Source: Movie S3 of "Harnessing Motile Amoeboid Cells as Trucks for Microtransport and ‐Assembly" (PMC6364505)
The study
The authors incubate the social amoeba Dictyostelium discoideum with microscopic particles of different materials, sizes and shapes, with or without chemoattractant, and film how cells and particles behave.

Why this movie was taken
It is a detailed recording of cells near a single bead, without any chemoattractant stimulus. Vegetative wild-type AX2 cells are in HL5 growth medium in a 24-well plate with polystyrene microbeads 20 µm in diameter (the large dark sphere). There is one panel, and no fluorescent marker is mentioned. Lines drawn on the image are computed tracks, not structures: the supplement gives red for a cell's centre of mass and turquoise for the bead, though they may look grey or white here. The cell's track is not drawn for the whole movie. Zeiss LSM 780, 20x magnification, one image every 30 s; the printed clock (hh:mm) runs from 00:00 to 02:20. Scale bar 25 µm.

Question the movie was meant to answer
How do a freely moving cell and a nearby bead behave over time, and does either affect the position or movement of the other?

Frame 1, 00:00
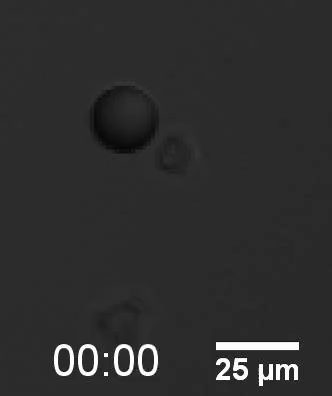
Vegetative Dictyostelium cells crawl over the well floor by polymerising actin into pseudopods at one side, gripping the substrate nonspecifically, without integrin-type focal adhesions, and pulling the rear in with myosin II. With no chemoattractant supplied, a cell should wander, holding a direction for some minutes before new pseudopods turn it. In HL5 these axenic cells also feed, taking up medium by macropinocytosis through actin-rich cups. The same sticky surface can bind polystyrene; in detachment assays cells held to it about as well as to glass [PMC3432024]. But a 20 µm bead is wider than the cell and probably too large to engulf. The experiment therefore asks whether the cell's traction, normally spent on moving itself, can shift a passive load, and whether the load changes the cell's path. Bead motion that follows contact and the cell's own direction would point to the cell; slow drift or Brownian jitter without contact would not.

At the start, one compact cell, roughly 10 µm across, sits right beside the bead, touching it or nearly so; transmitted light cannot show whether they adhere, or whether the cell reaches under the bead's overhang. It has no obvious long pseudopod. A second, more irregular cell lies about 60 µm away, clear of the bead. A single frame gives no movement yet.

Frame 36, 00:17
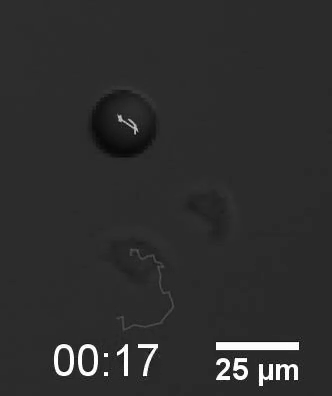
Both cells are migrating without carrying the bead. The cell beside it stays close for several minutes, stretches away by about 00:06-00:09, then separates and ends with a clear gap of roughly 20 µm. Probably actin-driven protrusion on the far side and myosin II contraction at the rear moved it off; if it had adhered, the bond did not hold.

The bead's outline shifts only about a micrometre, much less than its drawn track. The track's longest step falls around 00:06-00:09, as the cell draws away, so the neighbouring cell may have biased the computed centre; I would not read this as hauling.

The tracked, initially distant cell crawls roughly 45-50 µm along a curved path but gains only about 20 µm net. It elongates at 00:09, then broadens and slows after a turn, fitting the replacement of one dominant pseudopod by competing ones. It is closer to the bead, but one winding approach does not show attraction.

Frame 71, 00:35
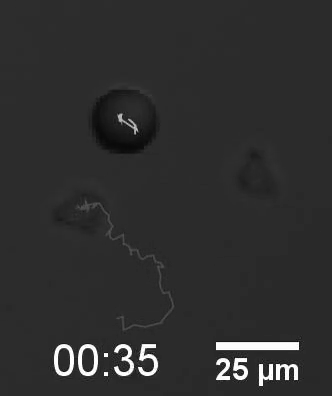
The tracked cell keeps crawling by replacing one pseudopod with another. It stretches out at 00:20, and by 00:23 it has two arms, one toward the bead and one to the side. By 00:26 the body has followed the bead-facing arm, so that protrusion probably gained the better grip while the other was withdrawn. It comes within roughly 10 µm of the bead's edge, then veers off sideways without touching. From about 00:29 it remains spread and changes shape, but its track knots up, suggesting that opposing protrusions cancel out. Small zigzags may be outline error.

The cell that began beside the bead moves a further 18 µm or so, ending farther from it, then also lingers and reshapes. One cell nearing while the other recedes gives no sign of a shared cue from the bead.

With no visible contact, the bead shifts by less than about a micrometre and its track hardly grows. This is a useful baseline: drift and Brownian motion barely displace it here.

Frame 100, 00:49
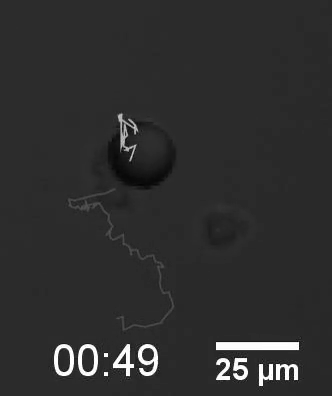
The tracked cell reaches the bead, and the bead now moves with it, the first good evidence of a cell shifting this load. By 00:40 the cell has reversed its outward excursion; at 00:41-00:42 it spreads an arm toward the bead, and it makes visible contact by about 00:43. The bead first shifts about 2 µm sideways, toward the flank the arm has reached, then travels roughly 10 µm in the last five to six minutes, a little under 2 µm/min, a crawling pace and far above its contact-free baseline.

Most of that movement is toward the side the cell occupies and partly over it, which argues for pulling rather than pushing. From about 00:47 the bead also slides sideways, away from a lobe that the cell spreads up the other flank, so a push or roll probably contributes. Probably the membrane sticks nonspecifically to the polystyrene, and actin-myosin traction against the floor drags or rolls the bead. The cell stays at its flank without visibly engulfing it.

The cell's track ends near contact, and the bead track's jump at 00:42 exceeds its real shift, probably because the outlines merge. The other cell crawls nearly 20 µm without touching the bead, so it cannot be the mover.

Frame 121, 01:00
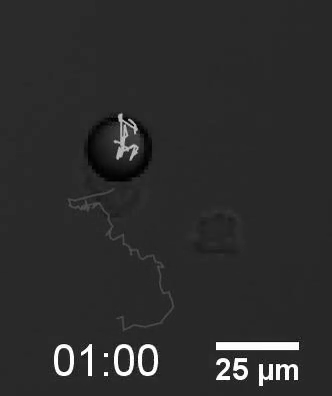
The cell keeps hold of the bead and moves it in bouts, but now shifts it back and forth rather than hauling it steadily. The bead stays almost still until about 00:52, then arcs nearly 6 µm by 00:54, sideways onto the flank where the cell lies stretched and also back the way it came. It drops about 4 µm toward the cell by 00:57, swings about 3 µm sideways by 00:58, and returns by 01:00. Its net shift is about 7 µm, roughly half its path.

The cell itself barely migrates: it reshapes from the bead's flank to a spread patch along its lower edge, so the bead moves over and beside a nearly stationary cell. Probably pseudopods compete in different directions while sticky membrane patches and cortical contraction pull or roll the bead. The reversals fit poorly with steady drift. The bead's sharper rim could mean it was lifted, but a focus change would look the same.

The free cell elongates, rounds and respreads with little net progress, still over 20 µm from the bead's edge, so poor displacement need not come from the load.

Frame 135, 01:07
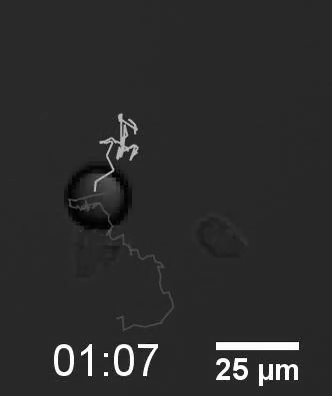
The cell changes from jostling the bead in place to migrating with it in tow. Until about 01:03 it spreads along the bead's near edge to one side while the bead shifts about 4 µm the opposite way, then swings partly back as the cell regroups by 01:04. This could be a pivot or roll about the adhesion patch.

The cell then extends away from the bead and crawls off, and the bead follows, covering roughly 17 µm in about two and a half minutes. At nearly 7 µm/min, this is faster than the earlier bouts and in the range known for unloaded vegetative cells. The cell stays ahead and in contact, including when the bead's path bends at 01:06, which supports adhesive pulling. Probably one pseudopod became dominant and gripped the floor, while myosin II contraction drew up the rear with the bead attached. Rolling and sliding look alike for a smooth sphere.

The free cell elongates and rounds up again with little net movement, so a bulk flow is unlikely.

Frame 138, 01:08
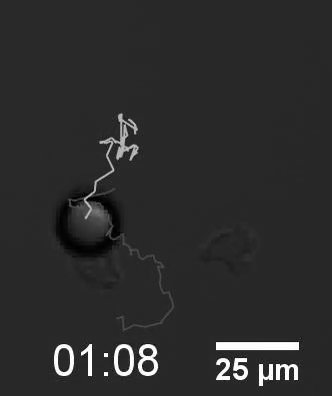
The cell keeps towing the bead, but the load is now catching up with it. The bead advances about 8-9 µm in a minute and a half, nearly the earlier rate, while the cell's leading edge gains only about 3 µm and stalls in the last half minute. The part of the cell visible ahead of the bead shortens from about 15 to 9 µm. Probably the stretched cell contracts by myosin II and reels the adhering bead toward its front; the bead rolling partly over the cell would look the same.

The bead's path zigzags sideways by about 3 µm per step as the cell changes from a spread, two-lobed shape to one compact lobe, then leans to one side. In the last step the bead swings opposite to that lean, which suggests a pivot or roll about a small adhesion patch rather than a rigid grip.

The free cell loosens from an oval into an irregular shape and creeps roughly 4 µm, without following the bead's zigzag.

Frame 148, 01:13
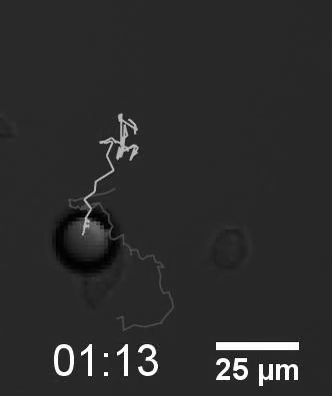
The cell slows from towing to a stop-and-go cycle: its front extends first and the bead follows later. The bead edges forward only about 1.5 µm until 01:11, then stays almost still to 01:12, with sideways steps in its track no bigger than tracking error. Meanwhile the cell narrows from a broad lobe into a tapered protrusion, and the part visible ahead of the bead grows from about 9-10 to 13 µm. By 01:13 the bead jumps roughly 3 µm toward that tip and shortens this lead again.

Probably actin polymerisation drives the front while the load holds back the rear, until new grip and myosin II contraction bring the bead forward. This delay supports the earlier reeling-in idea, though rolling onto the cell remains possible.

The free cell rounds up and stays put, so drift is unlikely to explain the jump. A third cell appears at the field's edge, about 30 µm from the bead, too far to be touching it.

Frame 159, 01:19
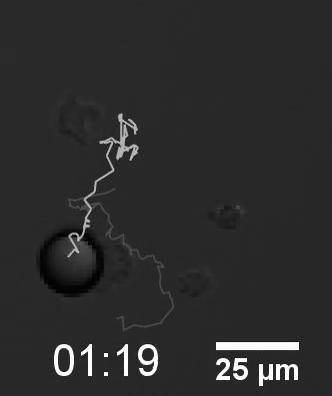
The free cell divides while the bead-bound cell loses its front and shifts to the bead's side. The free cell lengthens from its rounded shape by 01:14-01:15, pinches into a dumbbell at 01:16, and forms two bodies that separate by about 01:18, with centres roughly 22 µm apart at 01:19. In Dictyostelium, cortical myosin II drives furrowing and crawling daughters help pull themselves apart. The preceding rounding was therefore probably mitotic, making this cell a poor comparison for unloaded motility then.

The bound cell withdraws its tapered protrusion by 01:14, respreads as a broad fan, then gathers along the bead's flank. Without a leading tip, towing stalls: the bead drifts sideways by a few micrometres until 01:17, then moves about 6 µm by 01:19 past the cell rather than toward it. That fits a roll or pivot on an adhesive patch, or a push, better than hauling.

The third cell crawls in at about 4 µm/min without touching the bead.

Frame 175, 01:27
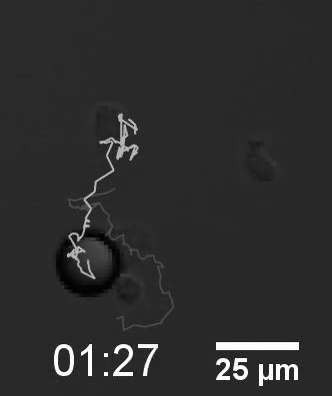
A second cell now reaches the bead: one daughter of the division crawls in and gathers against its flank by 01:27, having come close at about 01:25. The other daughter crawls away. Both cover nearly 20 µm net, so division has given way to ordinary pseudopod-driven migration. Their opposite directions argue against a shared attraction to the bead.

The original bound cell keeps contact but does not tow. It spreads along the bead's flank to 01:21, then regroups on the side facing away from the arriving daughter. The bead moves about 4 µm toward the cell's side, slips partly back, shifts roughly 5 µm the opposite way to the cell's regrouping by 01:25, then returns about 4 µm. The earlier steps precede the daughter's visible contact, so the bound cell probably made them, rolling or pivoting the bead on shifting adhesions. The last return could be this cell pulling or the daughter pushing.

The third cell creeps slowly, still far from the bead.

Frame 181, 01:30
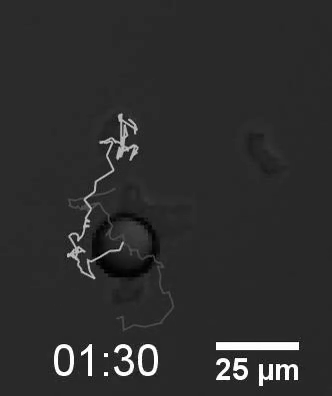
The original carrier hauls the bead again, and the newly arrived daughter does not take over. The carrier, which had regrouped on the flank away from the daughter, spreads into a broad, thin sheet by about 01:28, and the bead moves toward it. After lying almost still for the first minute, the bead travels roughly 10-11 µm in the next minute and a half, about 7 µm/min and close to the fastest earlier tow.

The compact daughter barely shifts while the bead slides past it, so it ends beneath the bead's lower edge. That argues against it pushing, though it may still act as a pivot or a drag. Probably the spread carrier gripped the floor over a wide area and pulled the adhering bead inward by cortical contraction. Both cells were beside the bead, but only the one that spread broadly moved it, so contact alone does not seem enough.

By 01:30 a lobe and a longer arm project from different parts of the bead's upper flank, perhaps competing pseudopods of this partly hidden carrier, and the bead slows and turns. The two distant cells reshape with little displacement, making bulk flow unlikely.

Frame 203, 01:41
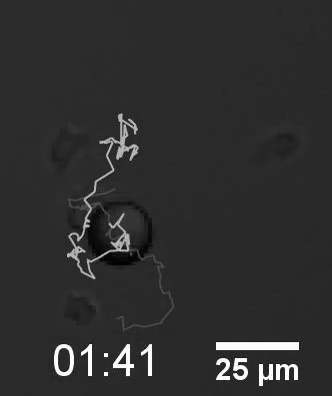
The daughter leaves the bead, and the original carrier stays with it. The daughter respreads along the bead's lower edge at 01:32, shifts to one side by 01:34, with a small gap then visible, and swings back beneath the bead by 01:37. It last appears to touch at about 01:38, then crawls clear, leaving a gap of roughly 10 µm by 01:39 and more by 01:41. If it adhered, the bond was reversible: probably nonspecific contacts peel away as a new pseudopod takes over.

The carrier lies as a thin arc around the upper flank. Until 01:37 the bead makes no net progress, swinging about 6 µm sideways by 01:34 and half of that back by 01:36, as if no pull persisted. As the daughter's contact ends, the bead moves about 10 µm in a minute and a half, about 7 µm/min, opposite to the daughter and onto the carrier's patch, which disappears beneath it. It then slips back about 5 µm by 01:40. Release from a tug-of-war would fit, but a fresh pull by the carrier would look the same; the backward slip suggests an elastic link or a roll.

A cell patch beside the bead at 01:41 is probably the carrier, relocated around the flank. The third cell crawls about 14 µm without contact or any matching bead movement.

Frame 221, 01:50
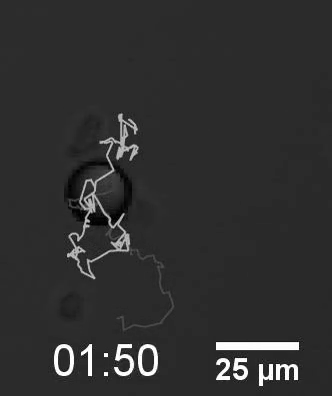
The cell left on the bead can still move it alone. From 01:41 to 01:44 the bead travels 8-9 µm, about 3 µm/min, toward the flank where that cell lies. The departed cell stays well clear, reshapes and shifts only a few micrometres, so release from a tug-of-war cannot explain this renewed motion. Probably the bound cell pulls on its adhesion, rolling or sliding the bead over itself: its visible patch shrinks under the rim and is hard to see by 01:47.

After a near-pause, the bead jumps roughly 6-7 µm by 01:48 in a new direction, toward the upper free cell, which has crept closer and comes near or into contact. This cell may have caught the bead and pulled, but the hidden cell could equally have rolled it. A faint patch on the bead's opposite side by 01:48-01:50 is probably the hidden cell re-emerging, which favours the bead having passed over it. The bead then shifts 2-3 µm toward that side. The distant cell leaves the field.

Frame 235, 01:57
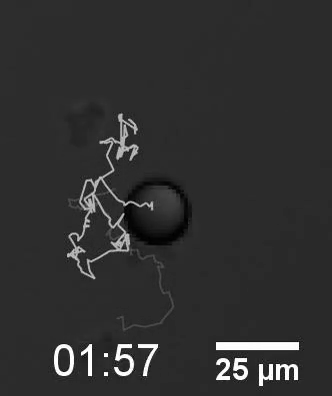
The hidden cell re-emerges and hauls the bead away by itself. Its faint, spread body lies at the bead's far flank and lower edge until 01:52, and the bead moves to that side: about 6 µm in the first minute, 3 µm more before a pause near 01:52 while the cell spreads widest, then roughly 3 µm/min from 01:52 until 01:55, almost stopping by 01:57, for a net shift of about 19 µm. The visible patch shrinks as the bead advances, is hard to see at 01:54, then reappears faintly beneath the bead's lower edge, toward its trailing side. Probably the cell gripped the floor ahead of the bead and contracted on its adhesion, pulling the bead over itself. Once the cell lay beneath or behind, it had little lever for further traction, which could explain the stall.

The upper free cell only reshapes in place, and a gap of nearly 20 µm opens. Any earlier contact was therefore not lasting, which weakens the idea that it pulled the bead. The lower cell crawls away by roughly 15 µm in a different direction, arguing against flow.

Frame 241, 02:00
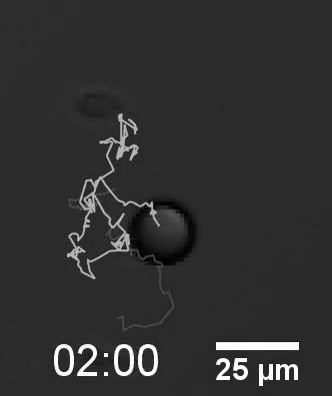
The bound cell restarts the stalled bead after a pause of about two minutes. Until 01:59 the bead only wobbles by 1-2 µm, while the cell shows as a faint, thin patch under its lower edge. In the last minute the bead then advances about 4 µm, mostly toward that edge, and the patch shrinks and can no longer be made out by 02:00. This repeats the earlier pattern of the bead being drawn over its carrier. Probably the cell spread a new protrusion, gripped the floor and then contracted on its adhesion. The stall I put down to lost leverage was therefore temporary, as expected if a cell can regain traction by extending out from under the load.

The upper free cell changes from a ragged, multi-armed shape to a compact one, then a long oval, moving about 7 µm away from the bead. It is clearly not touching, so it cannot be the mover, and its opposite direction argues against flow.

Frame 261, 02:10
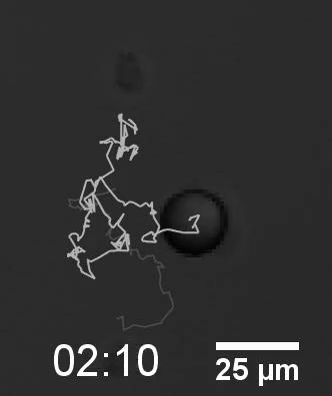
The bound cell turns its load around: it draws the bead one way, then extends on the opposite flank and hauls it back past its starting point. Until about 02:02 the bead moves in two steps of roughly 4-5 µm, first on in its previous direction and then sideways, while its carrier stays largely hidden. By 02:03 a faint, thin patch, probably the same cell, emerges at the far and upper flank and extends a narrow arm. The bead then travels about 16 µm toward that side, nearly all of it in the two minutes to 02:06, at close to 8 µm/min, with the patch first ahead of it and then beside it. Probably a new pseudopod won out, gripped the floor and pulled through the adhesion; rolling or sliding would both fit.

The bead next shifts about 5 µm, mostly toward the patch on its upper flank. By 02:08 the cell shows on another flank instead, and the bead stalls; by 02:10 the cell is barely visible.

The free cell crawls about 12 µm without contact, and does not share the bead's reversal, so common drift is unlikely.

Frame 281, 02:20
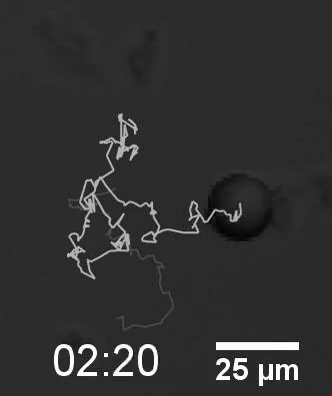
The bound cell keeps steering its load to the end, but by repeatedly changing its grip rather than towing steadily. Until 02:13 the bead swings about 5 µm one way and back; its carrier is faint, but a patch shows at the lower flank from about 02:11, so the outward swing is away from the visible patch and the return toward it. The cell then stands out at the leading, lower flank. The bead moves about 6-7 µm by 02:15, past that patch rather than onto it, then about 5 µm more, bending slightly toward it, until 02:17. By 02:18 the patch, probably the same cell, has moved to the upper flank as the bead drops nearly 4 µm, and the bead then climbs roughly 5 µm that way by 02:20. Probably each new pseudopod gripped the floor and redirected adhesive pulling or rolling; motion away from a patch would fit a roll or a push by hidden parts of the cell. The bead's net shift, about 14-15 µm, is roughly half its path.

The upper free cell mainly reshapes, while a broad newcomer crawls about 30 µm in five minutes without contact, so shared drift is unlikely. A cell at the field edge stays separate from the bead's rim.

Overall, contact lets a cell move a bead wider than itself; lasting guidance of the cell by the bead is not demonstrated.

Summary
Dictyostelium cells crawl by extending actin-rich pseudopods, gripping the floor and contracting with myosin II. When one adheres to the bead, that traction can also move it. Until about 00:40, with no lasting contact, the bead hardly shifts, even after its first neighbour leaves. A wandering cell makes contact at about 00:43, and the bead then moves in bouts: a little under 2 µm/min to 00:49, back-and-forth to 01:00, and nearly 7 µm/min during clear towing at 01:04-01:07. The carrier later stalls and shifts around the flank. A free cell divides at about 01:16-01:18; one daughter reaches the bead at about 01:26 but does not take it over. The original carrier spreads and hauls the bead past the daughter at 01:28-01:30, and the daughter leaves at 01:38-01:41. The carrier, probably the same cell throughout and often hidden, draws the bead one way to 02:01, reverses it by 02:06, and continues to 02:20. The bead ends roughly 43 µm from its start after a much longer path. Adhesive pulling or rolling is the likely mechanism, but neither adhesion nor cytoskeletal force is imaged.

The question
The movie answers clearly in one direction: cells change the bead's position. The bead is nearly stationary to about 00:40, moves once a cell makes contact (00:43-00:49), and follows an extending cell through a bend at 01:04-01:07. Nearby free cells do not share its motion, arguing against drift, and in the study's recording of smaller, 10 µm beads in buffer without cells, nearly all beads stay put for an hour and a half.

The reverse effect is only partly addressed. The tracked cell approached along a winding path and veered off at about 00:26-00:29 before contact, so attraction is not shown. Loaded cells stalled and turned, but free cells did too, and the cell's track ends near contact. A hidden carrier and one bead leave slowing or steering by the load unresolved.

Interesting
1. Proximity or brief contact did not guarantee transport: the cell beside the bead at 00:00 left without moving it, while a later cell hauled it. Adhesion may need time, area or a suitable cell state. Moderately sure of the difference, unsure of the cause and of whether the first cell ever touched. Test: membrane-labelled cells with interference reflection imaging, varied bead coatings and adhesion mutants; also medium without sugars and amino acids, which together weaken adhesion to polystyrene (PMC3432024).

2. One carrier apparently kept its load against a second cell. A daughter lay against the bead, on and off, at 01:26-01:38, yet the bead moved toward the spread original carrier, and it jumped about 10 µm that way as the daughter let go. Competing cells could stall cargo without capturing it. Fairly sure of identities to 01:38, since both cells stay visible; less sure whether the daughter adhered. Test: differently labelled strains and traction force microscopy.

3. The bead often advanced as the cell patch shrank beneath it, then paused until a patch emerged at another flank (01:50-02:10). New pseudopods may reset the rolling direction. Moderately sure of the sequence, unsure whether the bead rolls. Test: surface-marked beads, confocal imaging of actin and myosin II, and myosin-II-null cells.

